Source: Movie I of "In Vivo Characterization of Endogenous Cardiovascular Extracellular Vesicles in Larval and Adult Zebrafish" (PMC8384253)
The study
The authors use transgenic zebrafish with fluorophores tethered to the cell membrane to test whether extracellular vesicles, small membrane-bound particles released by cells, can be labelled and followed in living fish.

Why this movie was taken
It is part of the first test of the labelling approach. The fish is probably an anaesthetised Tg(actb2:HRAS-EGFP) larva, 3 days post-fertilization, in which a near-ubiquitous promoter drives GFP (green) tethered to the inner leaflet of the plasma membrane. A vessel of the peripheral circulation is imaged live; which vessel is not stated. Top panel: brightfield plus fluorescence; bottom panel: the same field, fluorescence only. Blue dashed lines in the opening frame mark the endothelium. The printed clock runs from 0.00 to 14.96 s. Scale bar 5 µm.

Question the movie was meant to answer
What carries membrane GFP inside the vessel, and how does it move relative to the blood cells seen in brightfield?

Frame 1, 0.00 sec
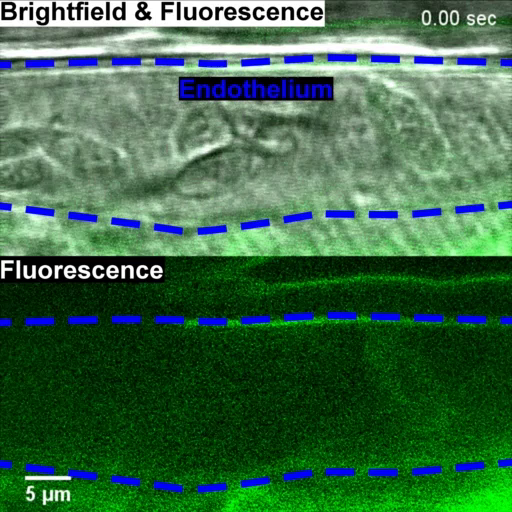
This is a small peripheral vessel in a living zebrafish larva, about 16 µm across: a tube of thin endothelial cells in which the heartbeat pushes plasma and nucleated, flattened oval erythrocytes. In the fish inferred here, HRAS-tethered GFP lines the inner leaflet of the plasma membrane, so any vesicle pinched off a labelled cell should carry GFP away with it. Extracellular vesicles are mostly too small to resolve, but a bright one can still appear as a blurred spot. The test is whether such spots travel in the plasma, separately from blood cells, or stay attached to cells or the wall.

At this instant, several blood cells occupy the lumen, some overlapping, with shapes that fit erythrocytes seen at different tilts. Membrane GFP is clearest in a thin line along one endothelial wall and in the tissue beyond the opposite wall. Most blood cells show little GFP above background, perhaps because the promoter is weak in them or they lie out of focus; one large cell, roughly 9 µm long, has a faint haze along its edge. No discrete GFP spot stands out in the plasma yet. A single frame cannot show flow, so speed and direction remain open.

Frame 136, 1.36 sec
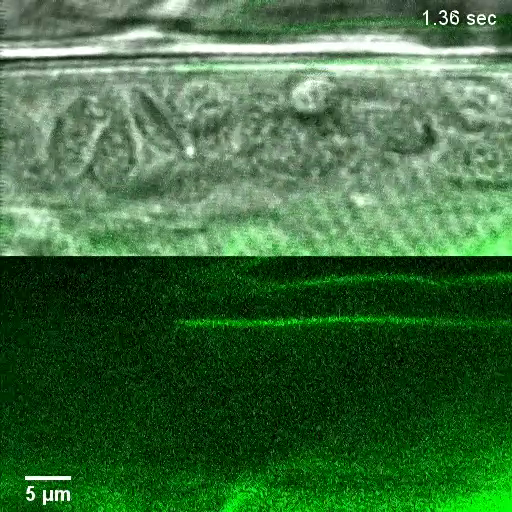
The heart keeps driving blood through this segment, and the first strong carrier of membrane GFP is a whole cell. From 0.20 to 0.40 s a blood cell about 8–9 µm across shows a bright rim and dimmer interior, as expected for HRAS-tethered GFP at the plasma membrane, and its fluorescence coincides with its brightfield outline. It crosses the view in about 0.2 s at roughly 300 µm/s, heading toward the stretch of vessel where the endothelial line is labelled. A faintly rimmed oval cell follows it out by 0.56 s. Most neighbouring erythrocytes stay near background, so labelling differs strongly between blood cells. The bright one could be a leukocyte or a high-expressing erythrocyte; its angular shape does not settle which.

The blood cells are replaced within tenths of a second while the endothelial line stays put, so GFP there belongs to the wall. Now, tilted erythrocytes, some nearly edge-on, share the lumen with a rounded, refractile body about 4 µm wide near the wall. It lacks clear GFP, as does a tiny bright point at one cell's tip, so neither counts as a labelled vesicle.

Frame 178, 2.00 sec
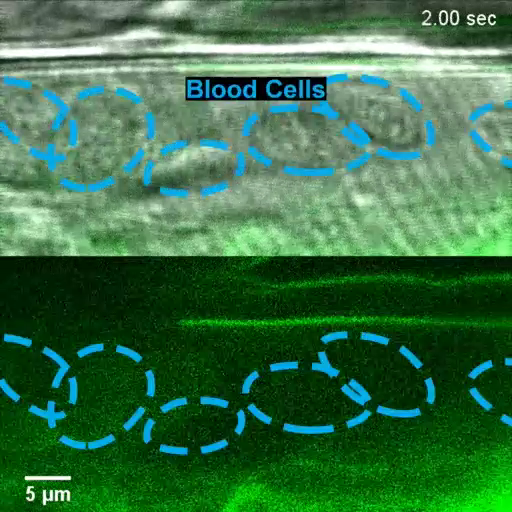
Circulation now brings through a short run of blood cells carrying membrane GFP, followed by cells that show almost none. At 1.56 s one cell has a bright rim. At 1.70 s a slim, oval ring about 11 µm long matches a tilted blood cell in brightfield, and a broader, more evenly lit disc travels nearby. One kind of cell could give both patterns: a tilted erythrocyte sectioned through its edges appears as a ring, while one lying flat shows a face of membrane. These shapes make erythrocytes more likely than leukocytes as the carriers here.

By 1.82 s nearly all GFP has left the lumen, and the six blood cells the authors outline now are near background. Uneven promoter activity between cells probably explains this, though differences in focal depth could contribute. The endothelial line stays fixed. So far GFP in the lumen is cell-borne; no separate vesicle is clear.

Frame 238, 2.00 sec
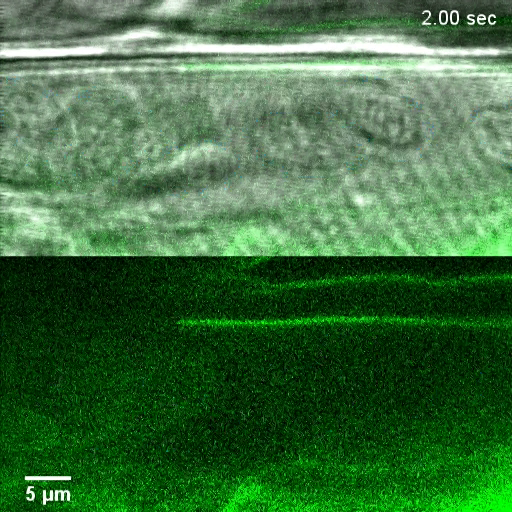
No circulation time passes here: the clock holds at 2.00 s and the same cells stay in place while the outlines are shown and then removed, so the stillness is a pause in playback and not a stop in blood flow. It therefore says nothing about speed or direction.

With the outlines gone, the held moment supports the earlier reading. The blood cells can still be made out in brightfield, including a tilted one with a banded, oval interior, perhaps its nucleus or optical fringes, and a slimmer, refractile one probably seen nearly edge-on. None has a distinct rim of membrane GFP, so these cells carry little detectable reporter in this focal plane. The endothelial line remains sharp, and a fainter line about 4–5 µm outside it probably marks the membrane of a neighbouring tissue cell. No discrete GFP spot stands out from the noise in the plasma, so a vesicle separate from cells remains to be shown.

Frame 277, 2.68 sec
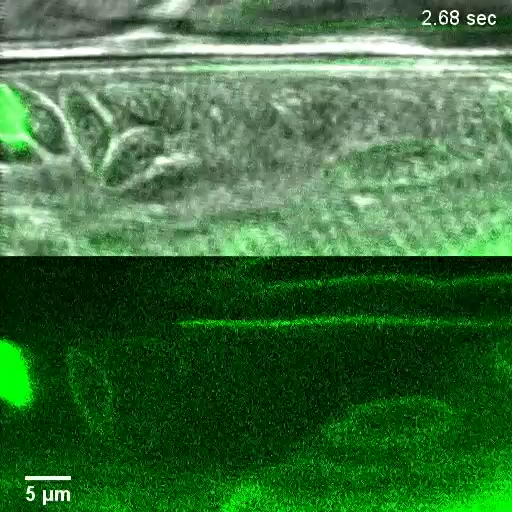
The blood is in a slower phase of its pulse: between 2.48 and 2.58 s a recognisable set of blood cells, an oval one with a rounder neighbour and a GFP-rimmed one behind, keeps its arrangement while travelling about 13–17 µm. That gives roughly 130–170 µm/s, still directed toward the stretch of vessel where the endothelial line is labelled. A small refractile body beside the wall, without clear GFP, covers slightly less distance, as slower flow near a wall would predict.

GFP-bearing cells again pass with weakly labelled ones. Now a slim cell and a longer oval one downstream show faint rims that match their brightfield outlines, supporting uneven reporter expression among probable erythrocytes. Entering behind them is something far brighter, at least 7 µm across, partly out of view and saturated, beside an unlabelled-looking cell. Its size favours a high-expressing cell, perhaps a leukocyte or thrombocyte, over a typical vesicle, though saturation hides any rim. No separate plasma vesicle is clear yet.

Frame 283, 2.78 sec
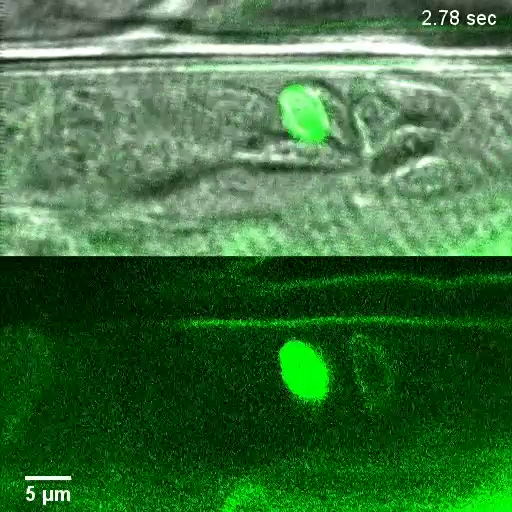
The heartbeat has probably sped the blood up: the intensely fluorescent body and the rimmed cell ahead of it both travel about 30 µm in 0.10 s, roughly 300 µm/s, about twice the speed measured earlier. Pulsatile pumping would explain this, but a full cycle has not been followed.

Now fully in view, the bright body is an oval about 7 × 5 µm that lines up with an outline in brightfield. It is shorter than the roughly 9 µm rimmed cell, presumably a tilted erythrocyte. A small, high-expressing blood cell such as a thrombocyte fits; a leukocyte or large cell fragment remains possible, and saturation may enlarge it. It keeps its tilt and moves among weakly labelled cells, closing on the rimmed cell by only 1–2 µm, so it is freely carried and not held by the wall.

The larger faint oval downstream has left, and a dim, broad GFP haze enters, perhaps a cell out of focus. No vesicle separate from cells is clear.

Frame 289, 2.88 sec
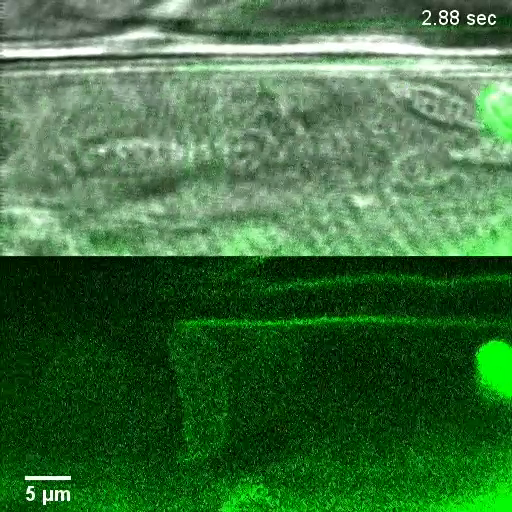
The blood is still being pushed the same way, but more slowly: the saturated body covers about 22 µm in 0.10 s, roughly 220 µm/s against about 300 µm/s before. This would fit the faster phase of a heartbeat beginning to ease, though one drop does not establish a cycle. The bright body keeps its shape and tilt, and its spacing from the rimmed cell ahead barely changes until that cell leaves. A weakly labelled erythrocyte follows close behind it, so this body travels with the blood cells.

The broad haze that entered earlier now resolves into a faint, elongated outline, about 6 × 15 µm and nearly spanning the lumen, moving slightly slower than the bright body. Membrane GFP along its edges supports a cellular source over free vesicles. It is long for one erythrocyte, so overlapping erythrocytes or a larger, deformed blood cell are possible; brightfield shows no clear matching outline. The wall stays fixed, and no separate vesicle is clear.

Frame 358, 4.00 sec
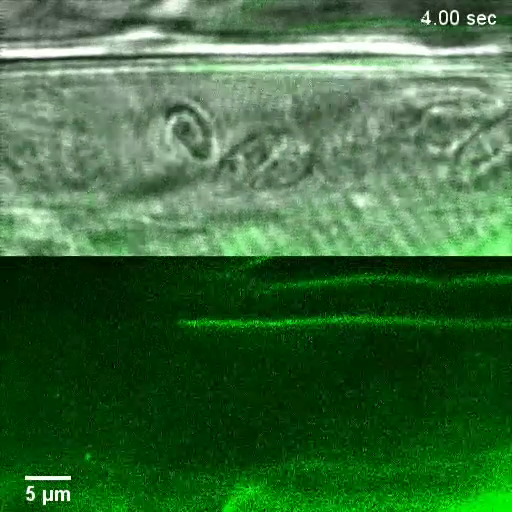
The blood now delivers the first candidate for membrane GFP carried apart from a cell. At 4.00 s a compact GFP spot, roughly 0.6 µm across, lies near the wall opposite the sharp endothelial line. It is not fixed there: it is absent at 3.84 s and appears at 3.98 s about 3 µm upstream, so it has already moved at roughly 150 µm/s. A pair of blood cells nearer mid-vessel covers about twice that distance in the same step, the lag expected of slow plasma beside a wall. No brightfield cell outline surrounds the spot, and the nearest clear blood cell is over 10 µm away, though a blurred cell may lie closer. A vesicle shed from a labelled cell would fit, its apparent size being set largely by optical blur; a small cell fragment remains possible.

After the saturated body left, blood cells kept passing with faint or no GFP. At 3.08 s a weak disc appeared, and at 3.64 s a slim ring matched a tilted, probable erythrocyte. The sharply outlined cells now present show no clear rim, which again fits uneven expression.

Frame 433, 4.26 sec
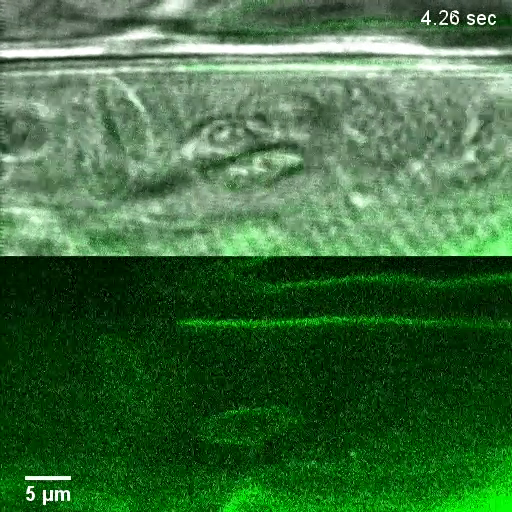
The flow is carrying the GFP spot, probably a vesicle, along the slow plasma layer beside the wall. After the clock's hold at 4.00 s, where the authors label it as an extracellular vesicle, it can be followed at each step, about 7 µm downstream at 4.06 s, 20 µm at 4.22 s and 29 µm at 4.26 s, so a wall speck or detector noise no longer fits. A small cell fragment remains possible. It does not move steadily: it slows from about 120 to 70 µm/s by 4.12 s, holds near 80–100 µm/s, then jumps to about 210 µm/s at 4.26 s. Neighbouring blood cells speed up then too, so the particle follows the heartbeat's pulse and is not held by the wall. It now passes over a fixed refractile speck that showed no GFP before.

A recognisable pair of blood cells nearer mid-vessel travels about 15 µm in the first 0.06 s, roughly 250 µm/s, and cells move at about 170–235 µm/s until 4.22 s, two to three times faster than the particle. Drag at the wall would explain its pace without adhesion. Meanwhile a slim, probable erythrocyte about 11 µm long arrives with a faint membrane-GFP rim, beside a weakly labelled neighbour, so cells and a separate small particle both carry GFP.

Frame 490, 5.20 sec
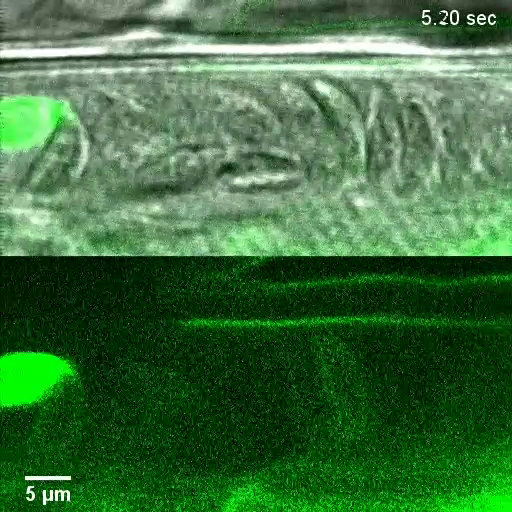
The circulation now delivers a second intensely labelled body, while the candidate vesicle has been swept away. The fixed refractile speck it overlay at 4.26 s is still in place without a GFP spot, which strengthens the reading that a particle was passing there.

The new body is at least 8 × 6 µm, still partly out of view and saturated, so a high-expressing blood cell fits better than a vesicle. It could be a different cell from the earlier one or the same cell recirculated. Its tapered end meets a thin, curved blood cell, but contact and overlap in depth cannot be told apart.

Before it came a faint broad disc at 4.42 s and a slim rim at 4.72 s, both matching cell outlines, then nearly unlabelled cells at 5.06 s. Now several arched, probable erythrocytes lie across the lumen; one carries a GFP rim about 12 µm long. This makes a single erythrocyte more plausible for the long outline at 2.88 s, perhaps with some stretching from movement during scanning.

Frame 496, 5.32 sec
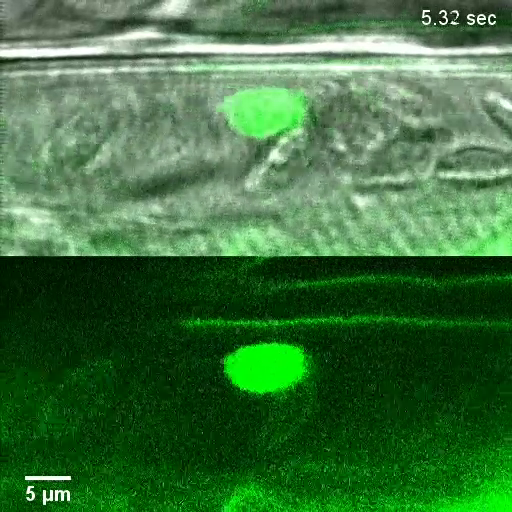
The blood is slowing within what is probably one heartbeat, and the intensely labelled body rides with it as a free cell-sized object. Its front covers about 25 µm in 0.12 s, roughly 210 µm/s, falling from nearly 280 to about 180 µm/s. An oval, probable erythrocyte nearer the opposite wall travels about 24 µm in the same time and also slows, so the deceleration belongs to the flow and not to the body sticking.

Now fully in view, the body is about 9 × 5.5 µm, larger than the earlier 7 × 5 µm one. That makes a second high-expressing cell somewhat more likely than recirculation, though a new tilt could change its profile. It levels out and its pointed end rounds off, through rotation, deformation or both. A faintly GFP-rimmed neighbour keeps pace beneath it; attachment or shared flow could explain this. Upstream, an oval cell arrives with faint GFP matching its outline. No separate labelled particle is clear.

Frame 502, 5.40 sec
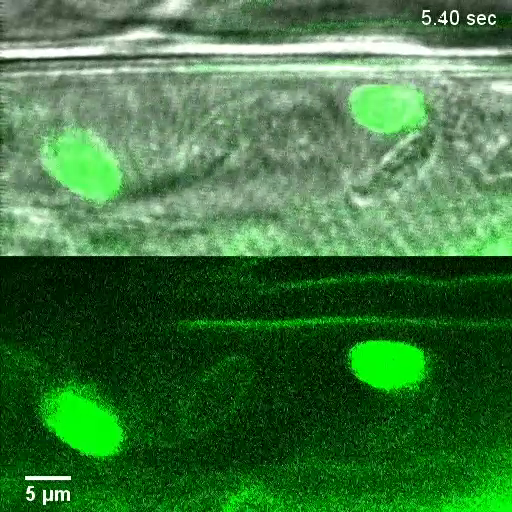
The circulation now carries at least two intensely labelled cells: a second enters at 5.36 s while the first is still in view, so this pair cannot be one cell recirculating, though either could still be the body seen near 2.7–2.9 s. The newcomer is a tilted oval about 10 × 6 µm and saturated. That size favours a high-expressing blood cell over a typical vesicle, but does not identify its type.

Flow keeps easing, more gently. The leading body covers about 13 µm in 0.08 s, roughly 175 then 160 µm/s, while the newcomer and a faintly GFP-rimmed, probable erythrocyte between them, both nearer mid-vessel, move at about 185–190 µm/s. Drag at the wall would explain this small difference.

The slim neighbour still keeps pace with the leading body, but its far end lags as it tilts, probably turned by shear. This still does not separate attachment from shared flow. No separate labelled particle is clear.

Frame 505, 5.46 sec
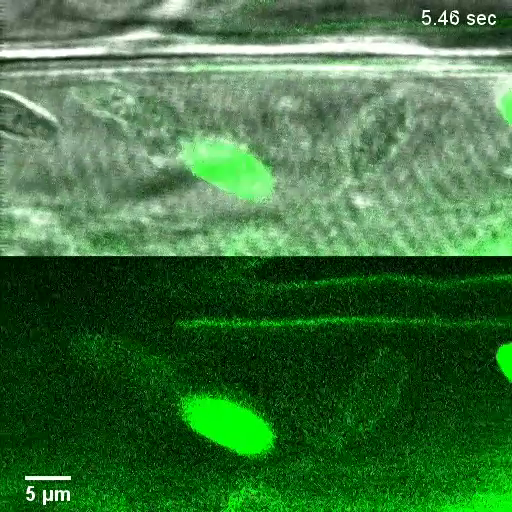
The heart has probably begun another push: the flow that was easing has sped up for every cell that can be followed. All three advance at roughly 165–190 µm/s until 5.42 s, then at about 310–330 µm/s by 5.46 s, if the clock steps are exact. The leading saturated cell beside the wall, the trailing one and the faintly GFP-rimmed cell between them all gain speed, so the cause lies in the flow and not in release from the wall. The leading cell's slim neighbour leaves view with attachment still unresolved.

The trailing saturated cell becomes longer and less tilted, about 11 × 5 µm, while the rimmed cell steepens; shear may turn or deform them, but movement during scanning could skew both this way. The streak of GFP behind the trailing cell matches a long, tilted cell in brightfield, so it is probably a weakly labelled erythrocyte, not a tail of shed membrane. Another thin cell without clear GFP follows. No separate labelled particle is clear.

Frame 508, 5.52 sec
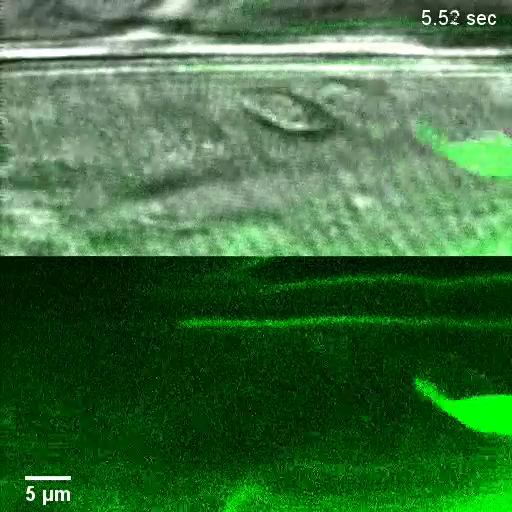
The heartbeat's push is still building: the remaining intensely labelled cell covers about 20 µm by 5.50 s and another 10 µm by 5.52 s, roughly 500 µm/s throughout if the clock steps are exact, against about 320 µm/s before. Weakly labelled, probable erythrocytes behind it, nearer the wall with the sharp endothelial line, also speed up, to roughly 400–460 µm/s, so again the whole column is being driven.

From 5.50 s the bright cell trails a narrow GFP-bearing process about 5 µm long. It keeps its length and moves with the cell, brightening by 5.52 s, while the erythrocytes lie separately behind it. My earlier reading, that the streak was not a tail, now looks incomplete: part of it may have been this process. A pulled-out membrane tether, a leukocyte's rear or a thrombocyte extension would fit, though a thin cell edge overlapping in depth remains possible. The process could in principle yield a vesicle, but nothing detaches here.

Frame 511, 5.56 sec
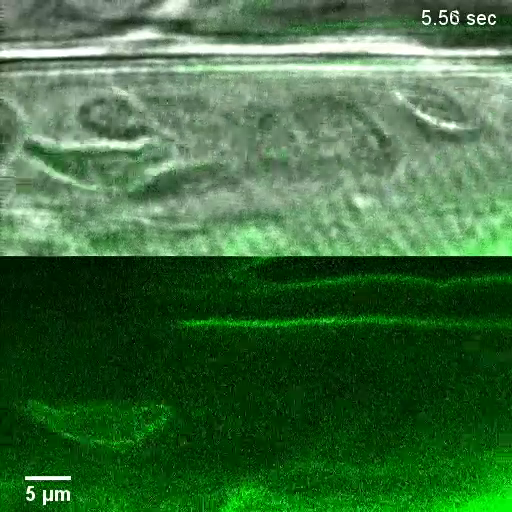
The fast phase of the heartbeat's push now seems to have levelled off. The tilted, weakly labelled erythrocyte near the sharply labelled wall covers about 16 µm in 0.04 s, roughly 400 µm/s, at or just below its recent speed, provided this is the same cell. The intensely labelled cell has been carried out of view with its GFP-bearing process, leaving no labelled fragment in view, so shedding from that process is still unsupported.

Behind them arrives a boat-shaped cell about 16 × 5 µm. Membrane GFP traces its curved side and both ends and is weaker inside, matching its brightfield edges. This fits a moderately expressing erythrocyte bent or flattened by shear, and again makes one cell plausible for the long outline at 2.88 s. Scan skew, two overlapping cells or a larger leukocyte cannot be excluded. A smaller oval cell beside it carries no clear GFP, so labelling still differs between neighbours. No separate labelled particle is clear.

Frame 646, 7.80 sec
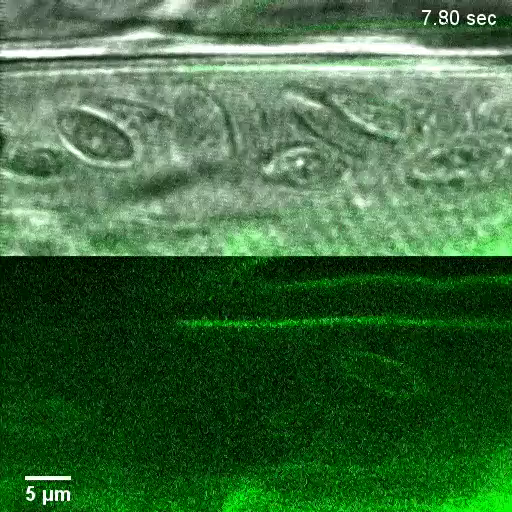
The heartbeat keeps pushing blood through in pulses, and the cells in this segment are renewed several times over. The boat-shaped cell keeps its GFP rim as it leaves by 5.72 s, its speed easing from roughly 340 to 230 µm/s, and similar surges of the blood cells recur about every 0.42 s, near 143 beats per minute. Membrane GFP in the lumen is mostly faint and follows cell outlines. A compact rim about 6 × 5 µm and a paler cell pass at 5.92 s, a thin line nearly spans the vessel at 6.70 s, soft discs follow at 7.06 and 7.42 s, and a tilted ring about 9 µm long is present now. Flattened erythrocytes seen edge-on, face-on and obliquely would explain these. The clearest oval cell, probably an erythrocyte with its nucleus inside, carries no clear GFP, so expression still looks patchy.

From 6.12 to 6.26 s a pair of dim GFP specks, about 2–3 µm apart in mid-vessel, travels together for about 30 µm at 200–245 µm/s, as fast as nearby cells. Because the pair keeps together, small vesicles or fragments are possible, but so is the edge of a weakly labelled cell. Bright points inside some cells lack matching GFP, so they are optical or intracellular features. No intensely labelled cell appears.

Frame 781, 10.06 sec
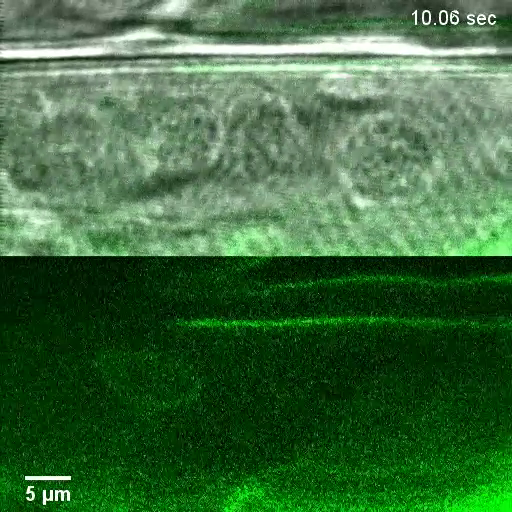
The blood now brings a second particle that carries membrane GFP apart from a cell, and its motion can be followed. At 8.86 s a compact, bright GFP spot, roughly 0.7 µm across, enters within about 3 µm of the wall opposite the sharp endothelial line, much as the 4.00 s particle did. By 9.22 s it has travelled about 40 µm downstream, slowing from roughly 240 to 50–70 µm/s. Blood cells slow over the same period, from about 410 to 190 µm/s, so the particle shares the easing of the heartbeat but moves at only about a third of their speed. Drag beside the wall would explain this, and noise or a wall speck would not. No brightfield cell outline travels with it. A vesicle in the plasma layer fits; a small cell fragment remains possible.

Cells still carry most of the visible GFP in the lumen. After a cell-poor moment at 8.20 s, rims and soft discs pass. At 9.32 s a curved cell about 12 µm long and an oval beneath it carry GFP matching their brightfield outlines. Now rounded, textured discs about 10 µm wide, probably erythrocytes lying face-on, fill the vessel; only one has a faint rim. Expression stays patchy.

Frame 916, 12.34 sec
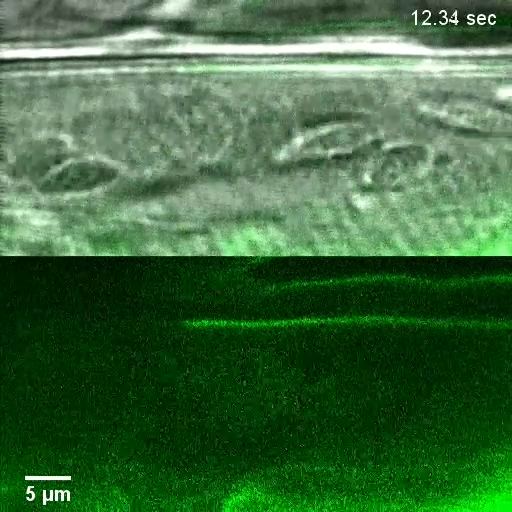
The circulation carries a third small GFP-bearing particle, this time beside the sharply labelled endothelial wall. It appears at 11.20 s about 2 µm inside that wall, measures roughly 0.5 µm, and travels about 28 µm downstream by 11.40 s, at about 100–150 µm/s and then nearly 190 µm/s. No cell outline encloses it. It moves at about 60–75% of the speed of the blood cells and speeds up as they do, so it is carried by plasma, and noise or a fold of the fixed wall does not fit. A vesicle is probable, a small fragment possible.

Most luminal GFP is still a weak coat on some blood cells, with almost unlabelled cells between them. At 10.80 s two oval cells carry faint GFP matching their brightfield outlines, and at 11.56 s a tilted ring about 9 µm long again fits a single flattened erythrocyte. Little GFP lies in the lumen at 11.94 s. The lens-shaped cells now in view, one about 9 × 4 µm with a darker interior, perhaps its nucleus, are sharply outlined yet show no clear GFP rim, so focus alone does not explain their dimness. Several cells lie across the vessel at 11.20–11.56 s, while most clear ones now lie along it; changing shear during the heartbeat could reorient them, but these are different cells.

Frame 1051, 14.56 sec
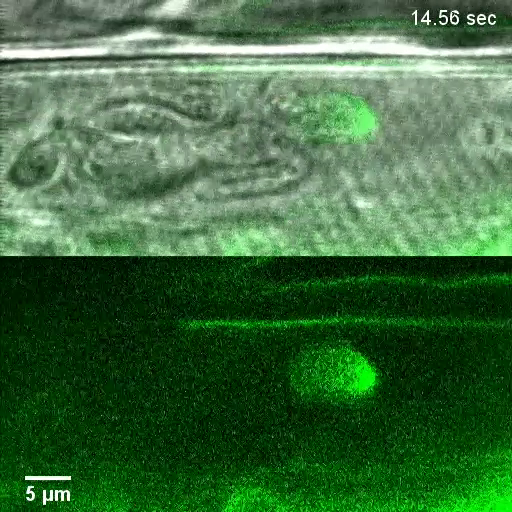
The blood brings the brightest small particle so far and then two strongly labelled cells. From 12.46 to 12.64 s a round GFP spot about 0.6 µm across travels some 44 µm about 5 µm inside the sharply labelled wall, at roughly 200–250 and then 330 µm/s. It keeps pace with, or slightly outruns, the blood cells, as expected away from the wall. It lies in clear plasma at first and passes beside a tilted cell at 12.60 s, so a vesicle fits best, with a small fragment possible.

At 13.54 s a large cell, about 11 × 8.5 µm, crosses with a bright GFP rim and textured interior, slowing from over 400 to about 260 µm/s by 13.66 s as its profile becomes rounder. A leukocyte or large erythrocyte would fit. Around it come weak carriers: a faint oval about 10 µm long at 12.70 s and thin rings about 9 µm long at 13.06 and 13.94 s.

At 14.44 s another labelled body, about 10 × 7 µm, enters near the same wall ahead of probable erythrocytes with no clear GFP. A saturated cap about 2–3 µm wide lies at its downstream end, while the rest is dimmer with a rim at 14.46 s. Concentrated membrane at one pole, as in a polarized leukocyte, could explain this, but so could membrane tilted through the focal plane or an overlapping small cell. By 14.56 s nothing has separated from it.

